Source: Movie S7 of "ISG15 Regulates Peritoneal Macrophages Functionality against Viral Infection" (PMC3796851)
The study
The authors compare cells from normal (ISG15+/+) mice and mice lacking ISG15, asking how they respond to virus and handle particles, and test drugs acting on the PI3K/AKT/mTOR pathway.

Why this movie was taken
It is the no-inhibitor control for the drug-treated films. Resident peritoneal macrophages from ISG15+/+ mice were treated with type I interferon (100 units/ml, 16 h), then given green fluorescent latex beads, 1 µm in diameter (20 per cell in the related figure legends; the live-imaging methods say 10). Green is bead fluorescence; grey is transmitted light showing the cells. There is no membrane or internal marker. Single panel, live confocal imaging, 24 frames. The printed clock (h:min:s) runs from 0:00 to 1:55, so about 5 min per frame, although the methods state 10 min. Scale bar 50 µm.

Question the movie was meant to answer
How do the beads and the interferon-treated normal macrophages interact over about two hours, and does the number or position of beads relative to the cells change?

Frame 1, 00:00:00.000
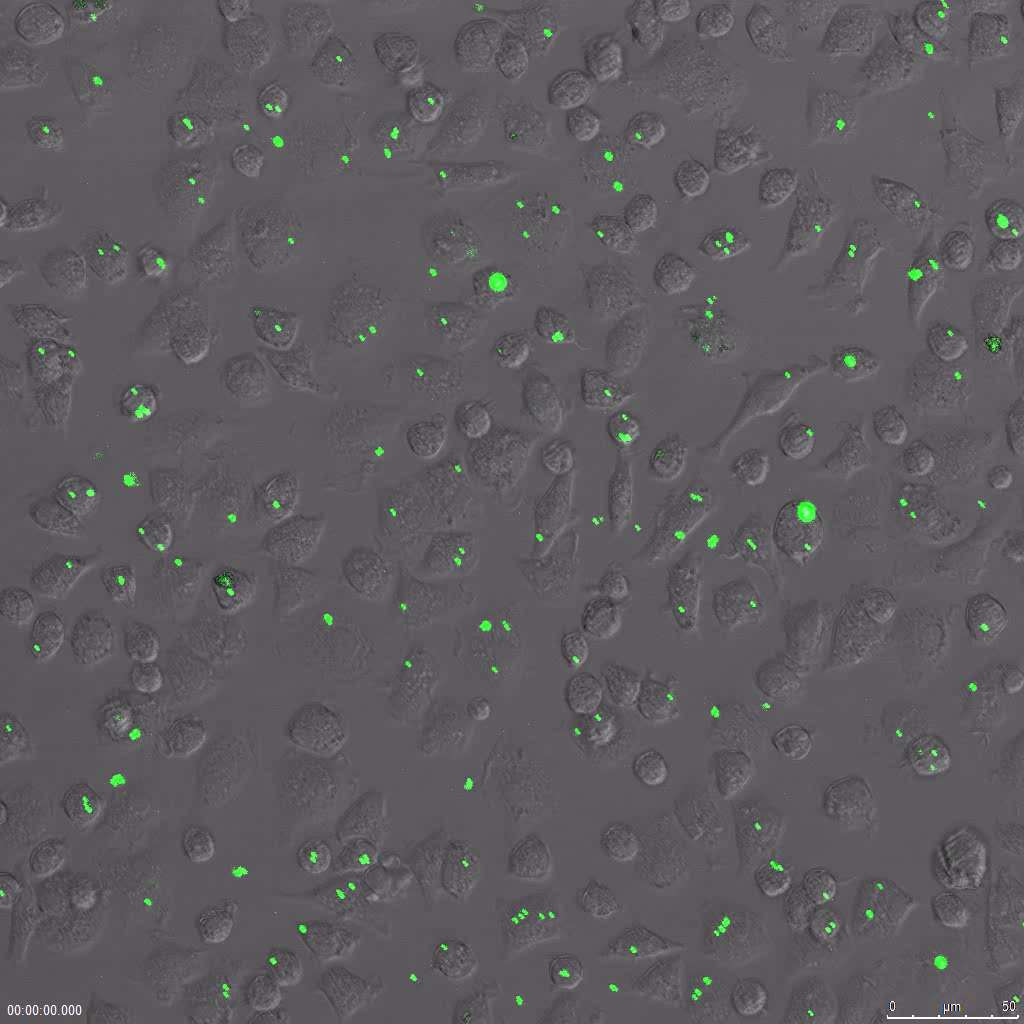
Peritoneal macrophages are resident phagocytes that clear particles from the body cavity. When a particle touches the surface, receptors hold it, actin pushes the membrane around it, and PI3K lipid signalling helps the cup extend and seal. The resulting phagosome is then usually carried inward along microtubules and fuses with lysosomes. Plain latex carries no specific ligand, so scavenger-type receptors or adsorbed serum proteins probably mediate capture here; in cultured human alveolar-type macrophages, a scavenger-receptor blocker removed 96% of latex-bead binding (PMC2527561). Latex also resists digestion, so an engulfed bead should persist as a marker of where its phagosome goes. Sixteen hours of type I interferon should have induced ISG15 along with many other antiviral genes. This drug-free film sets the baseline for uptake when PI3K/AKT/mTOR signalling is intact.

The population is adherent but mixed: some cells are rounded, others drawn into spindles with long processes, and many are so thinly spread that transmitted light barely shows them. The rounder ones may include some lymphocytes. Bead encounter has already begun, with about 150 fluorescent spots in the field: many cells carry one to several beads or clusters while others have none. Many beads that seem to lie free between the obvious cells are over or beside these thin ones, though a few are on open substrate. Several spots are much larger than 1 µm, so they are probably clumps or out-of-focus beads, and spot counts are not bead counts. Without a membrane marker, a bead over a cell could be bound or engulfed; shared movement with the cell would show attachment, but not internalization by itself.

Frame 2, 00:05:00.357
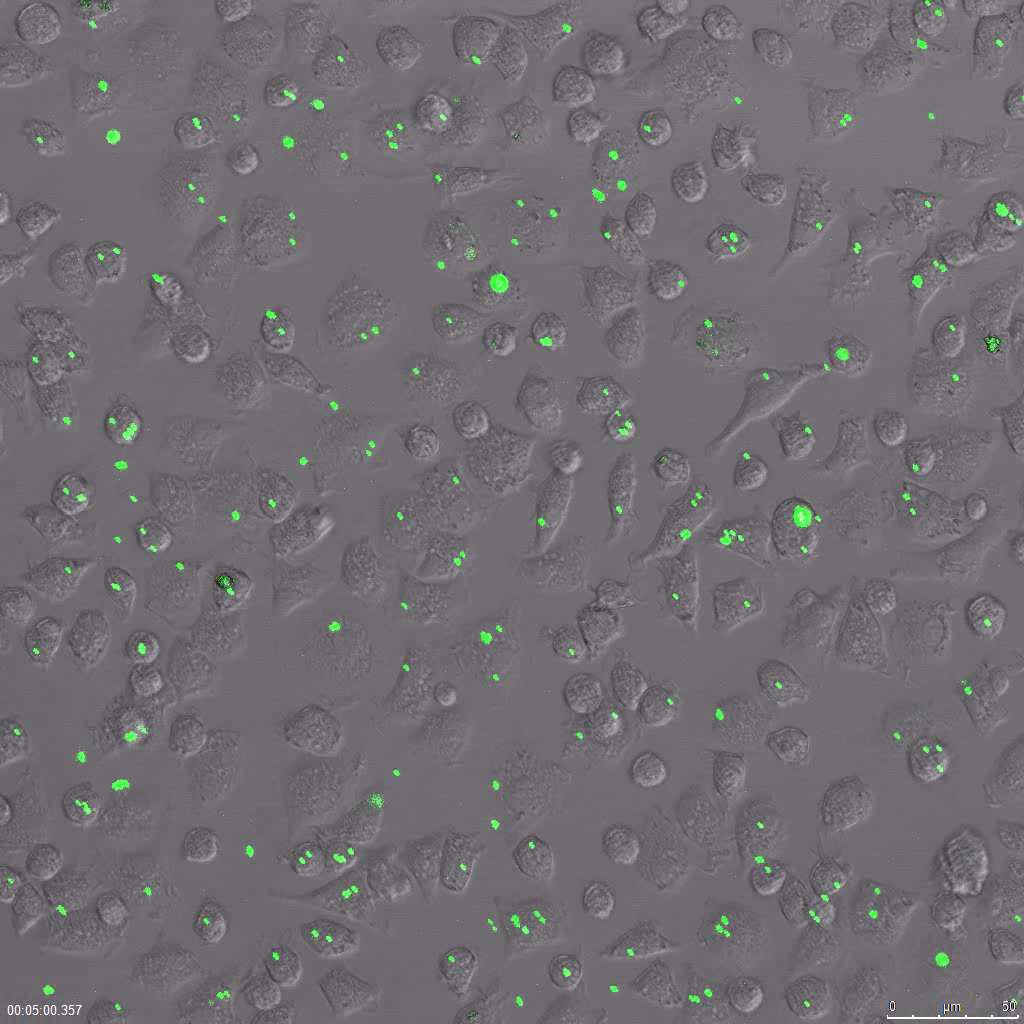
Bead capture continues: in five minutes several macrophages that carried no bead have gained one, and some carriers now hold more. One large flattened cell has gone from one bead to two at its margin, and a clump that lay just outside a small branched cell now overlaps that cell's edge as the cell has spread. New free beads also appear between cells, so particles are probably still settling from the medium and uptake is partly limited by how often beads and cells meet.

One rounded cell shifted about 10 µm and took its bead cluster along, so those beads are firmly held, either bound or inside. On the long spindle-shaped cell, the bead on its process now sits about 9 µm nearer the cell body, while another has appeared at the tip. If it is the same bead, actin flow could have swept it along the surface, or microtubule motors could have carried its phagosome inward; the five-minute gap cannot separate these.

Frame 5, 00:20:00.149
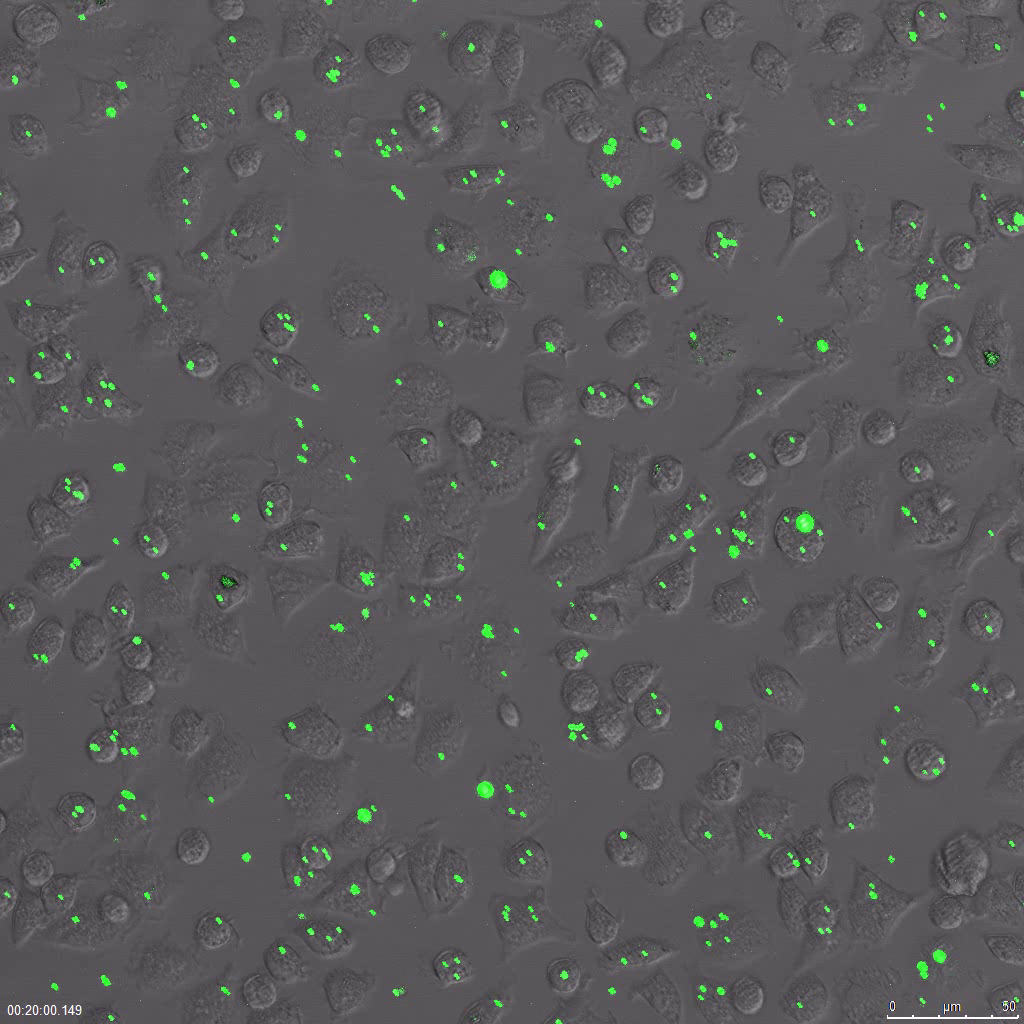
The macrophages keep accumulating beads, and capture now outpaces any visible loss. A compact rounded cell that held one bead at 5 min has gained more over the next two frames and now carries a small clump. Beside a neighbouring group of rounded cells, beads that arrived separately have gathered at one cell's edge. Its thin margin is probably catching them and drawing them inward by actin flow, though clumping of beads alone could look similar. Another cell gained a second bead by 10 min and has kept both, so attachment is stable, whether or not the beads are inside.

Uptake stays uneven: a few smooth rounded cells remain bead-free even beside loaded neighbours, through chance or weaker phagocytic capacity. The cells are also remodelling, and one rounded pair has flattened and elongated, widening its reach. On the long spindle cell, the tip bead is gone while the other remains over the body, so the tip contact was probably transient.

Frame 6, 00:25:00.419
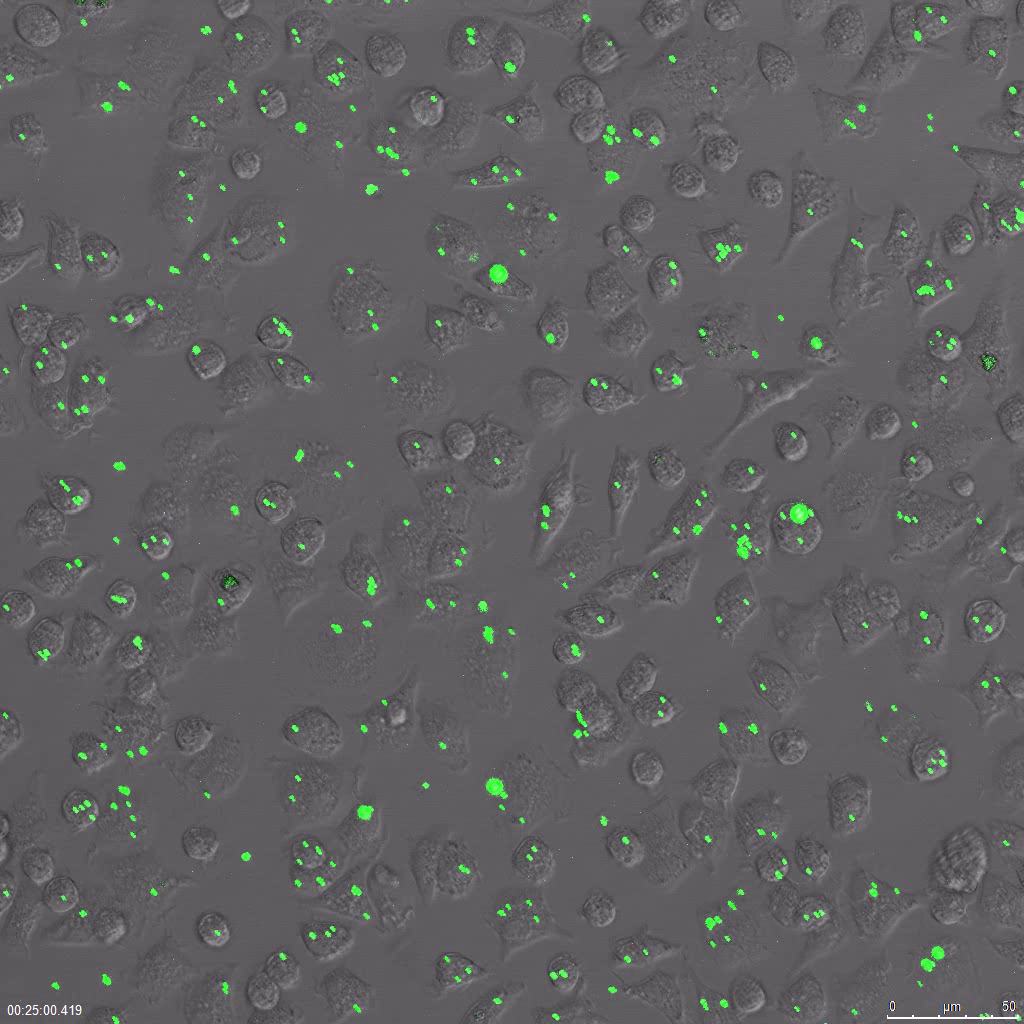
The macrophages are now consolidating beads as well as capturing more. Near one edge of the field, a rounded cell that was bare has gained a bead, and its neighbour has gone from one to two. On the branched cell, a clump at the margin has joined the beads over its body, and another rounded cell has rearranged its scattered beads into a tighter cluster. Actin-driven surface flow or inward phagosome transport could produce this; settling or sticking beads could contribute.

In the group of rounded cells, beads that had gathered at one edge now form a line reaching between the cell bodies, which favours handling by the cells over clumping alone. Attachment also survives movement: one rounded cell shifted roughly 13 µm with its beads. Another drew in its short tail, and its bead clump now lies within its outline, as expected during engulfment, although a bead riding on top would look the same.

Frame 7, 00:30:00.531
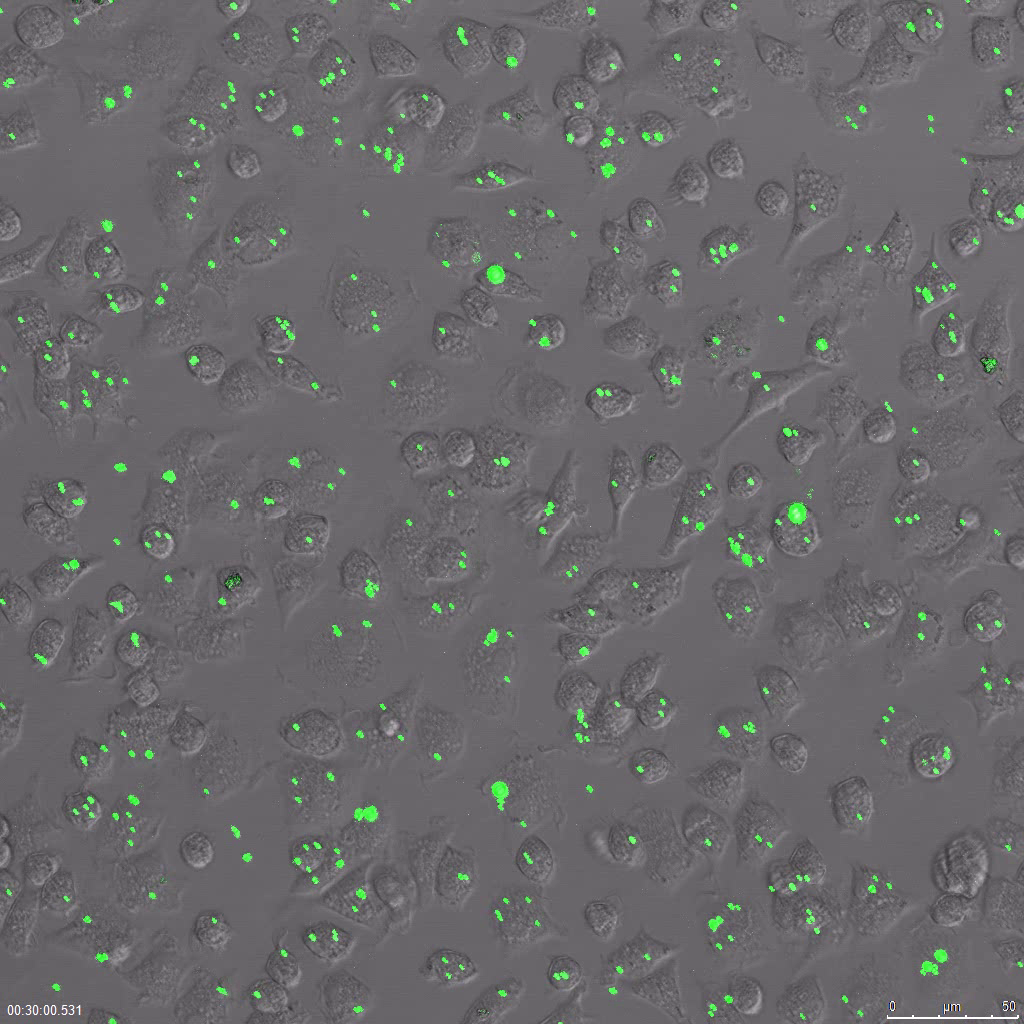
Capture still dominates, and it has now reached cells that had stayed bare: two touching rounded cells have both gained beads, and two other rounded cells carry their first. Some of the earlier bead-free cells therefore seem to have lacked encounters rather than the ability to bind. The long spindle cell and a large flattened cell also each go from one bead to two, while new free clumps show that particles are still arriving.

Gathering is less uniform. In the group of rounded cells, the bead line between the bodies has barely moved, so it may be waiting on closure of a cup or simply be stuck at the junction. In one irregular, heavily loaded cell, the main clump has separated into two as the cell changed shape. Those beads are not locked in one compact mass; membrane flow or separate phagosome movements could divide them. The earlier consolidation was thus probably not a steady inward march.

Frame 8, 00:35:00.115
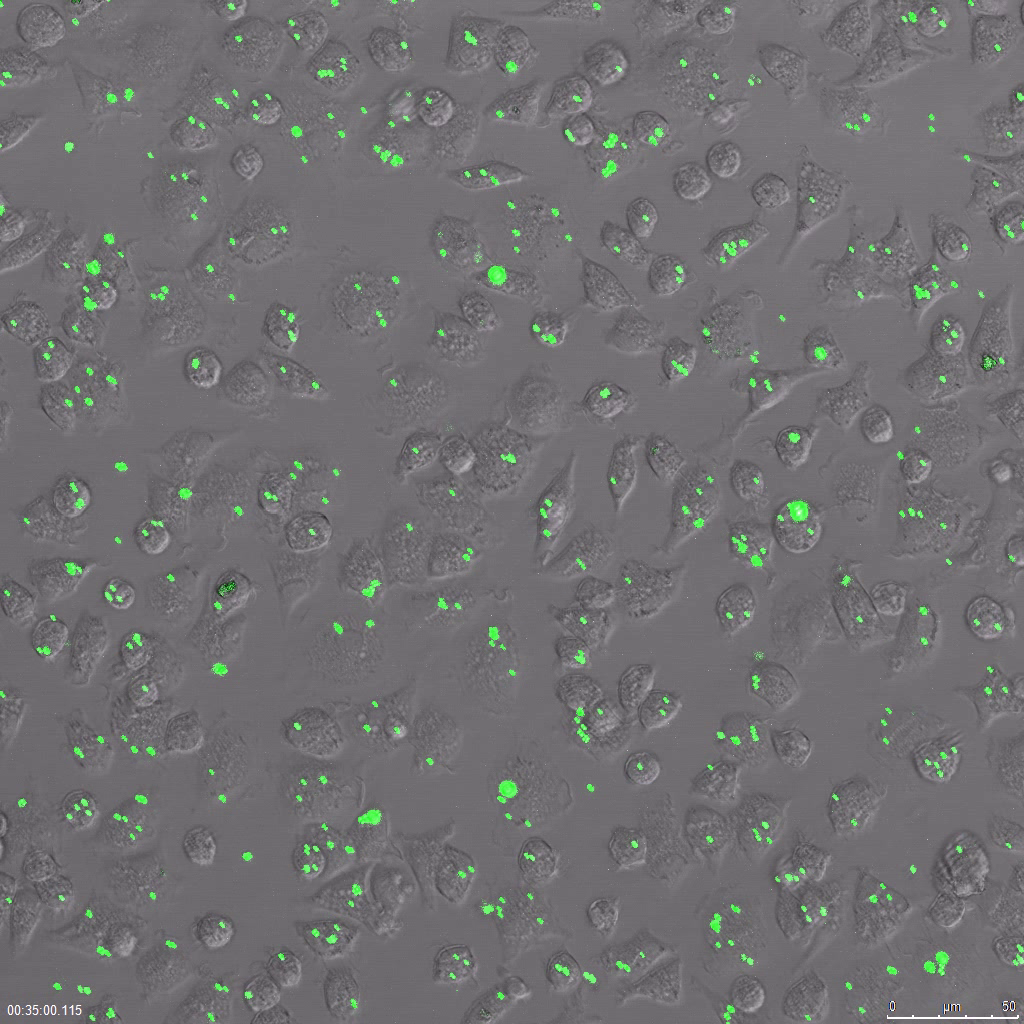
The macrophages are still capturing beads and rearranging those they already hold. A rounded cell below a bead-loaded neighbour gains its first bead, a larger smooth cell that was bare now carries several, and another bare rounded cell has one at its edge. A few rounded cells remain empty, so uptake is still uneven.

Bead handling runs in both directions. In one cell, beads spread over a broad area have partly gathered over a compact rounded body as the cell changed shape; actin contraction or inward phagosome traffic could do this. In another, a wedge-shaped clump has resolved into several spots within the cell outline. Separate phagosomes could spread this way, but so could surface beads coming apart or turning in the focal plane. Some bead clumps between cells have hardly moved, suggesting that drift alone does not explain the regrouping on cells. The cells therefore appear to drive much of it, though internalization remains unproven.

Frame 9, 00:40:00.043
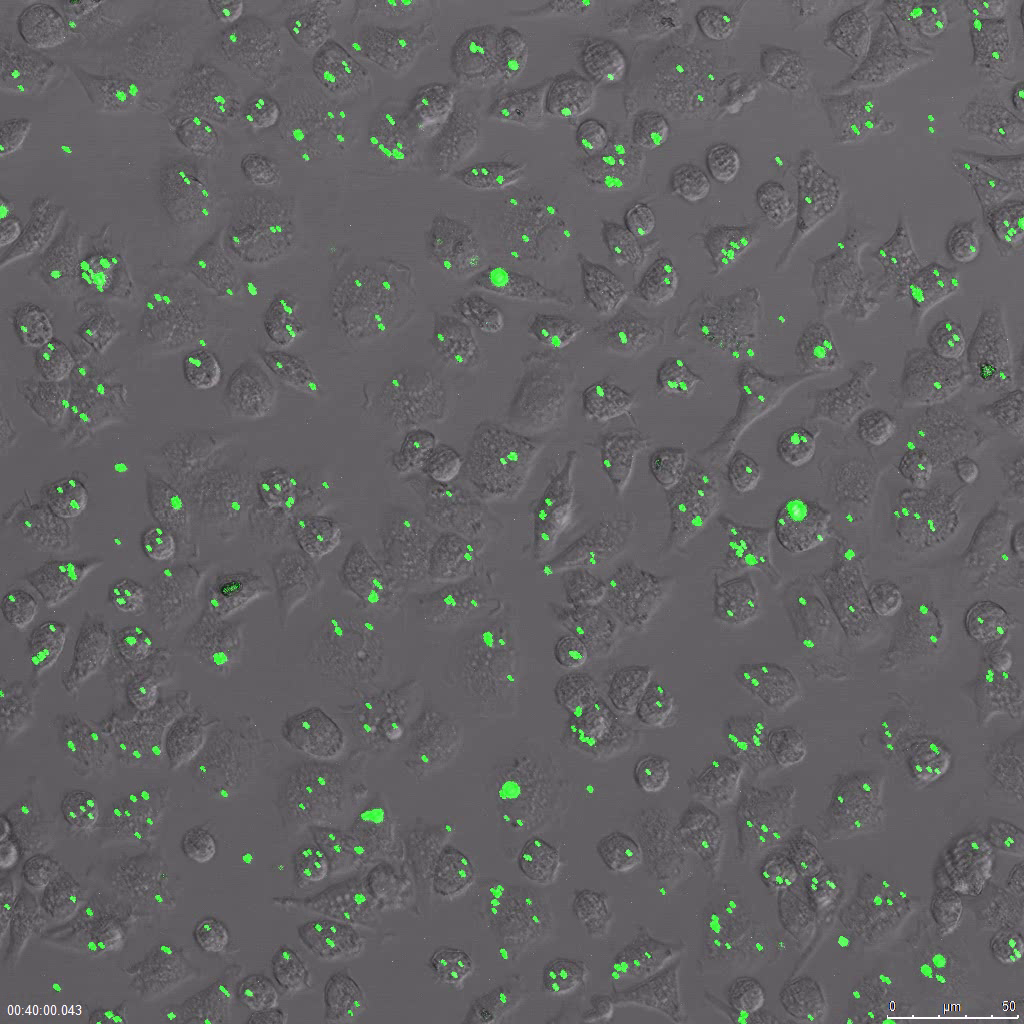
The macrophages are now gaining beads partly by moving to them, so encounter depends on cell motility as well as settling. A loaded rounded cell has shifted roughly 8 µm toward a neighbouring clump, and both sets of beads now lie over it. Elsewhere, a thin flat cell has spread to a large clump that was just beyond its edge; the clump also sits a few micrometres nearer the cell, as if a protruding, actin-rich margin met it and pulled it back. Another rounded cell has gained two beads at its side, matching two that disappeared from just outside.

A clump on open substrate has barely moved, which argues against bulk drift. Inside one cell outline, however, a compact cluster has separated into several spots, so capture is not followed by uniform gathering. One bead-bearing cell flattened into a spindle and kept its bead, showing firm attachment but not engulfment. A touching pair of rounded cells remains bare, so uptake is still uneven.

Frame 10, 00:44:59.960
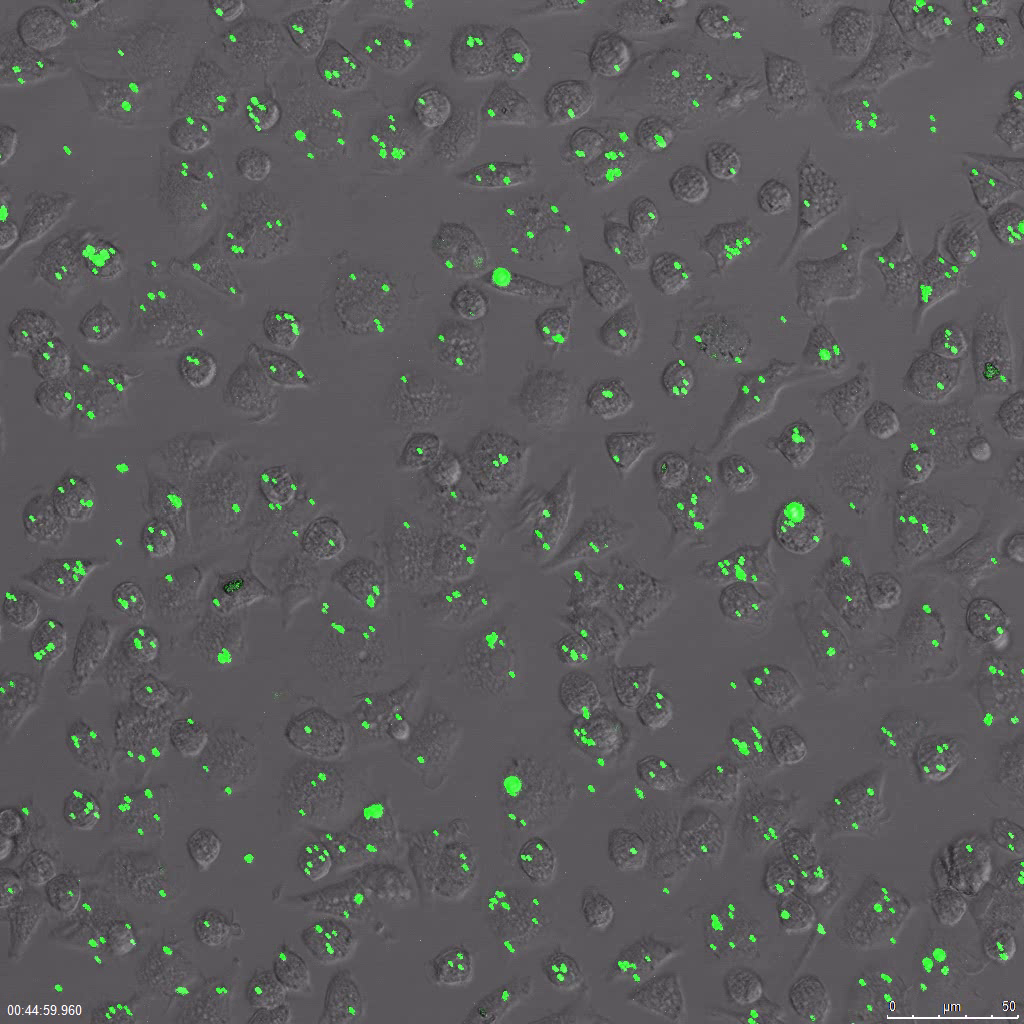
The macrophages keep capturing beads and are pulling some contacts over their bodies. On one thin, elongated cell, two spots that lay at or beyond the margin now sit within its outline, having moved about 10 and 16 µm while closing their separation from roughly 17 to 7 µm. The cell itself shifted less, so membrane flow driven by actin, or retraction of a thin, poorly visible margin, probably brought them in; microtubule transport would require that they were already engulfed. Its neighbour has extended a tip beneath a clump that hardly moved, so here the cell travelled to the particle.

Supply still contributes: one cell of the touching bare pair takes its first bead while its partner stays empty, a single-bead rounded cell now carries two, and new clumps lie along another cell's lower edge. Beside one bare rounded cell, a bead group has tightened over a very thin, spread cell, so some rearrangement is movement across a cell that already held the beads rather than new capture. Engulfment remains unproven.

